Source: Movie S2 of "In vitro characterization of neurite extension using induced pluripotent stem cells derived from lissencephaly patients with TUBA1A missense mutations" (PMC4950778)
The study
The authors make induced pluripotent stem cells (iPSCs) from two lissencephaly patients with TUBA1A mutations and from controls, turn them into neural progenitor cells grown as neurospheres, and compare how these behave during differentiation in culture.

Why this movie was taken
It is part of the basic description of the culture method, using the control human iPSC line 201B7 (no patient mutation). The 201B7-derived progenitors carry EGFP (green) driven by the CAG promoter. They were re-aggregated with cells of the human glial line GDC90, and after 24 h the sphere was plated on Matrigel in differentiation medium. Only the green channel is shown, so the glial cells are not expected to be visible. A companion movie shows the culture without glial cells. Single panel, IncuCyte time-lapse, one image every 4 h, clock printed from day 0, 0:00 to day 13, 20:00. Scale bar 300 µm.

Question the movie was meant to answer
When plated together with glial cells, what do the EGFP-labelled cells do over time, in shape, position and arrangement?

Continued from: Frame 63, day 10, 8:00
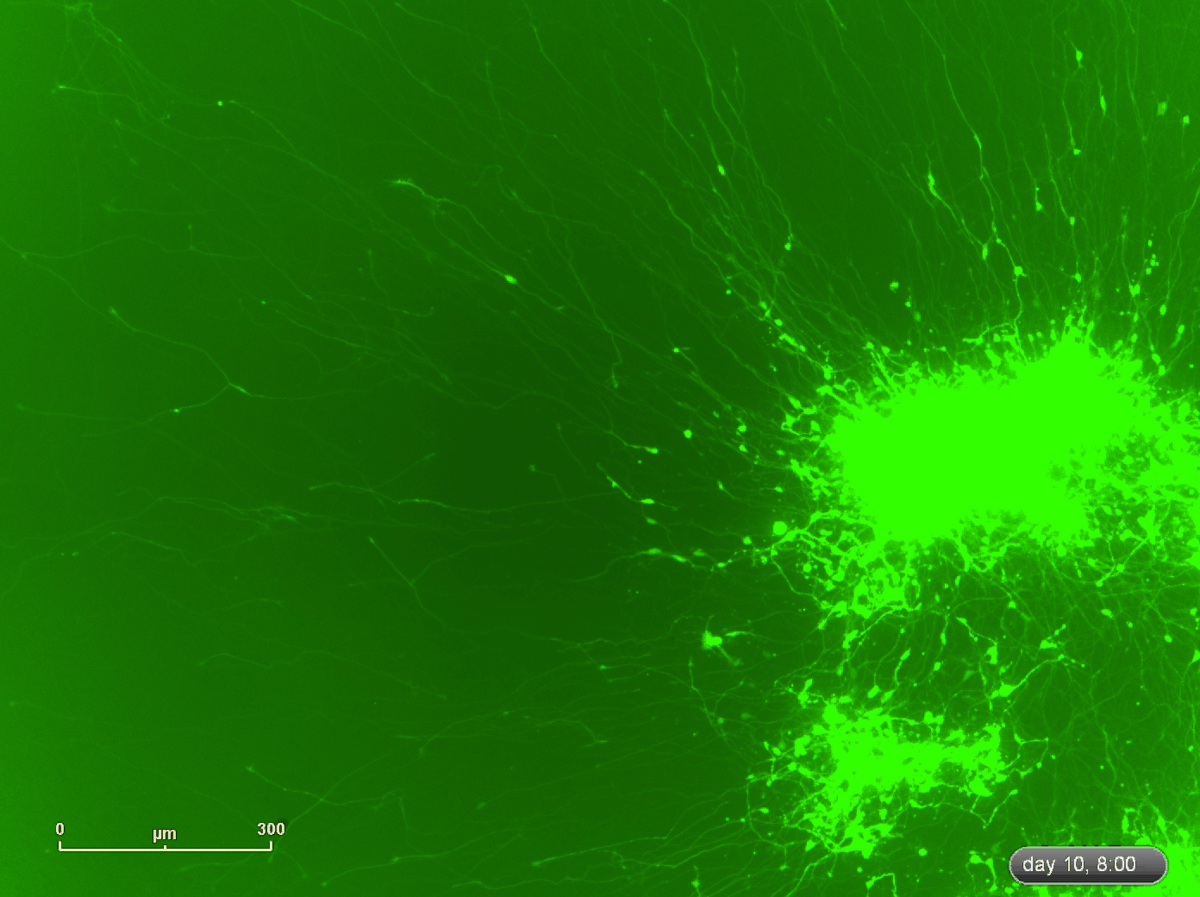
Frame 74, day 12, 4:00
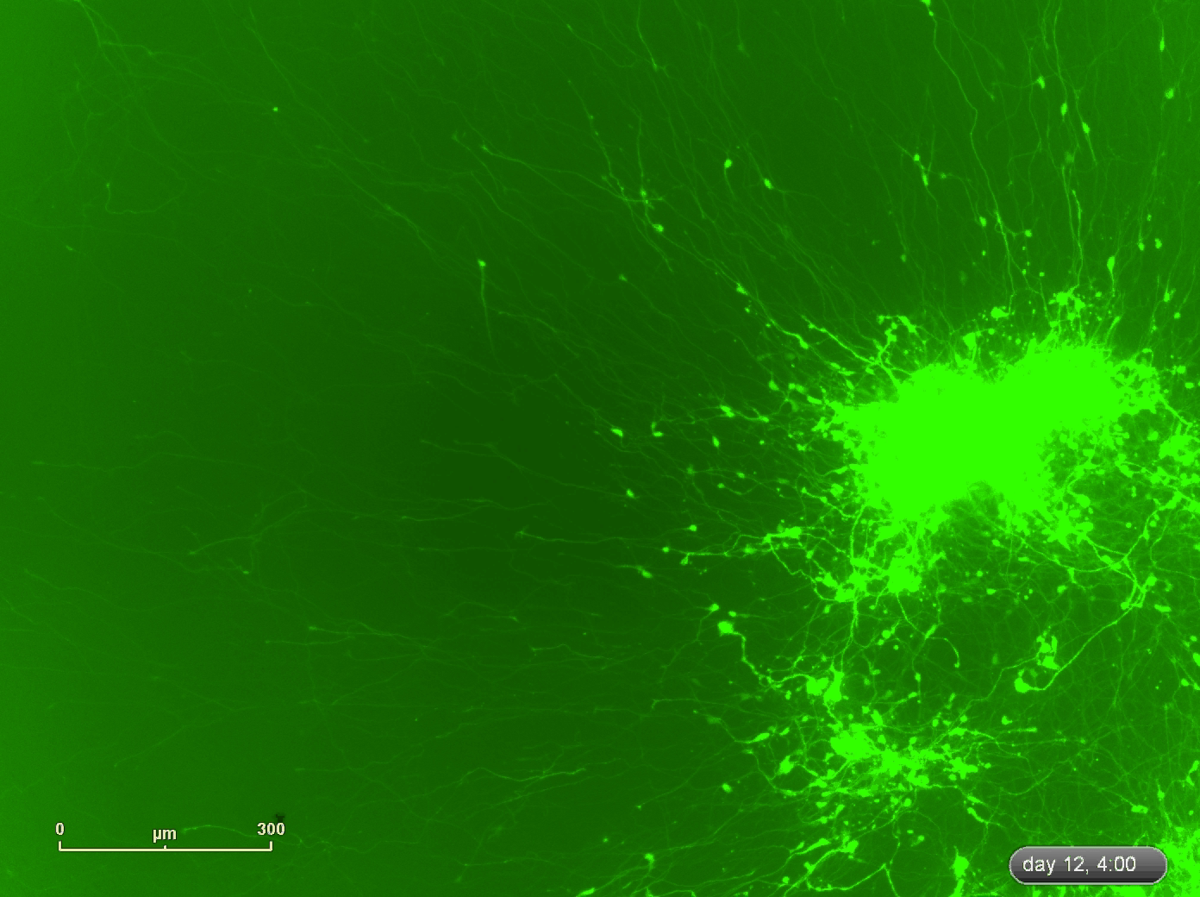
The progenitors' progeny continue to leave the sphere, while neurites and cell bodies in the gap regroup. The lower lobe loses about two-thirds of its solid core and becomes mostly separate, process-bearing bodies, and the main mass shrinks and opens on the side away from open substrate. Migration probably does much of this, as more bodies now lie 150-400 µm out along the radial neurites, but death could contribute.

Dispersal is not one-way. Scattered cells in the gap draw into a compact clump by day 11, 4:00-8:00, with a thick process about 130 µm long. It curls into a loop within 12 h and by the end appears joined to a long, curved strand toward the main mass. Neurite bundling and tension probably drive this, perhaps over unseen glia. The bright branched cell beside the gap barely moves, then appears linked to the lobe by a process, making it less likely to be a roaming cell.

Far-out neurites are individually dim, and few thick ones remain, but they cover about as much of the outer field as at day 10. The distal network is therefore holding its ground, with no sign of wholesale retraction.

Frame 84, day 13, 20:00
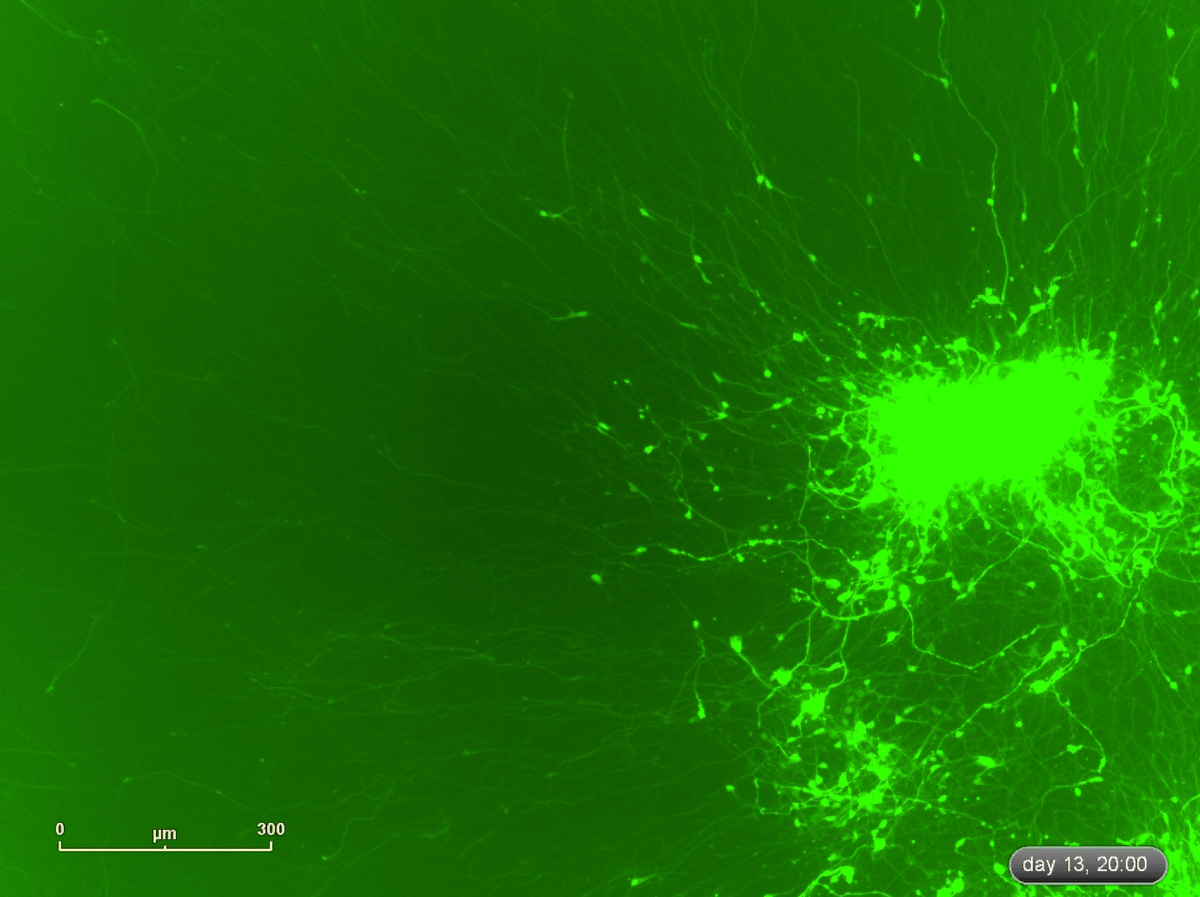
The progenitors' progeny are building a sparse, linked network while the sphere keeps loosening. The looped clump in the gap tightens into a small node, still tied to the main mass by its long strand. By day 13, 8:00 it appears joined to the tongue by another process, and a further neurite runs about 150 µm into the gap, then lengthens more slowly and hooks by the end. Tension and bundling probably straighten these links, while growth cones add branches; synaptic contact is not shown.

The main mass loses material most clearly on the side away from open substrate, where a ring of strands and bodies stands apart. The tongue and lower lobe also thin, through dispersal and possibly death; fading EGFP could exaggerate the loss. Bodies string along a beaded radial process, compatible with migration, varicosities or degeneration, and more bodies now lie 150-250 µm beyond the rim.

Dim neurites still cover the outer field to its edge. Labelled cells thus changed from a compact aggregate to a dispersed, neurite-rich network. In the companion culture without added glia, labelled cells instead left as a dense, spreading sheet of cell bodies, with no comparable halo of separate long neurites. The glia therefore probably hold bodies back or favour neurite growth, though one culture of each kind cannot settle it.

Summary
Control progenitors, aggregated with unseen glia, pass from a cohesive sphere to a dispersed, neurite-rich network. On Matrigel, growth-cone traction and microtubule extension probably drive outgrowth, while weakening cell-cell adhesion and migration probably loosen the sphere. At day 0 the labelled cells form a smooth, compact mass. One process probes and withdraws within 8 h, several clear the rim by 12 h, and many reach 200-400 µm by day 3, when a gap is opening within the sphere. Tracked tips mostly advance 4-15 µm/h, though some turn, stall or swing abruptly as if pulled. A dim pioneer neurite nears the field edge by day 5, 12:00, and others reach it, about 1.2 mm out, by day 6, 16:00; this distal network then persists. Spindle-shaped bodies become clear along the radial neurites from late day 5. Until then the main mass shifts toward the outgrowth side; from about day 7 it shrinks to roughly a third of its area, and the lower lobe breaks into separate, process-bearing bodies, mostly after day 10. Meanwhile some cells in the gap regroup into a node joined by long strands. Death or fading EGFP may add to the apparent loss; in other human stem-cell lines a CAG-driven transgene was silenced on differentiation (PMC10876724).

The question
The labelled cells change from one rounded aggregate (day 0, 0:00) to a radial halo of neurite-like processes (day 3, 0:00), then to long, crossing neurites with elongated bodies outside the rim (day 6, 16:00). Scattered bodies and a loosened sphere follow (day 10, 8:00), then a smaller core, dispersed cells and linked strands (day 13, 20:00). The movie answers clearly for overall shape and arrangement, but only partly for individual position, because 4 h intervals, saturation and crossing processes prevent secure tracking. In the companion movie without glia, the labelled front moves about 370 µm in 44 h as a dense sheet of bodies, whereas here the rim moves about 110 µm and sends out separate neurites. This fits a glial effect, but the cultures also differ in sphere number and display, the glia are invisible, and nothing proves that the labelled cells are neurons.

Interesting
1. Neurites extend days before bodies clearly line up along them. Early neurites or glia may serve as tracks, or each body may follow its own leading process. In the companion high-magnification movie, titled translocation-like movement, bodies move outward behind such processes, one at about 6 µm/h on average. I am fairly sure of the order, unsure of the cause. Labelled glia, nuclear tracking and laser cutting of neurites would test this.

2. A few branched or spindle cells apparently move 30-50 µm/h without a long trailing neurite, whereas most tracked bodies move at about 10 µm/h or less and pause. This could reflect progenitor- or glial-like cells beside migrating neurons. Confidence is moderate, because identities may be confused between frames. Imaging every 10 min, then staining for SOX2, GFAP and doublecortin, would test it.

3. Scattered cells in the gap regroup around day 11, and the resulting clump becomes a strand-linked node while the sphere disperses. Neurite tension may gather cells locally, and the straight, abruptly swinging distal neurites of day 4 also suggest tension. The regrouping is fairly clear, the mechanism speculative. Cutting strands and watching for recoil, or inhibiting myosin II, would test it, with a death dye to exclude collapse of dying cells.

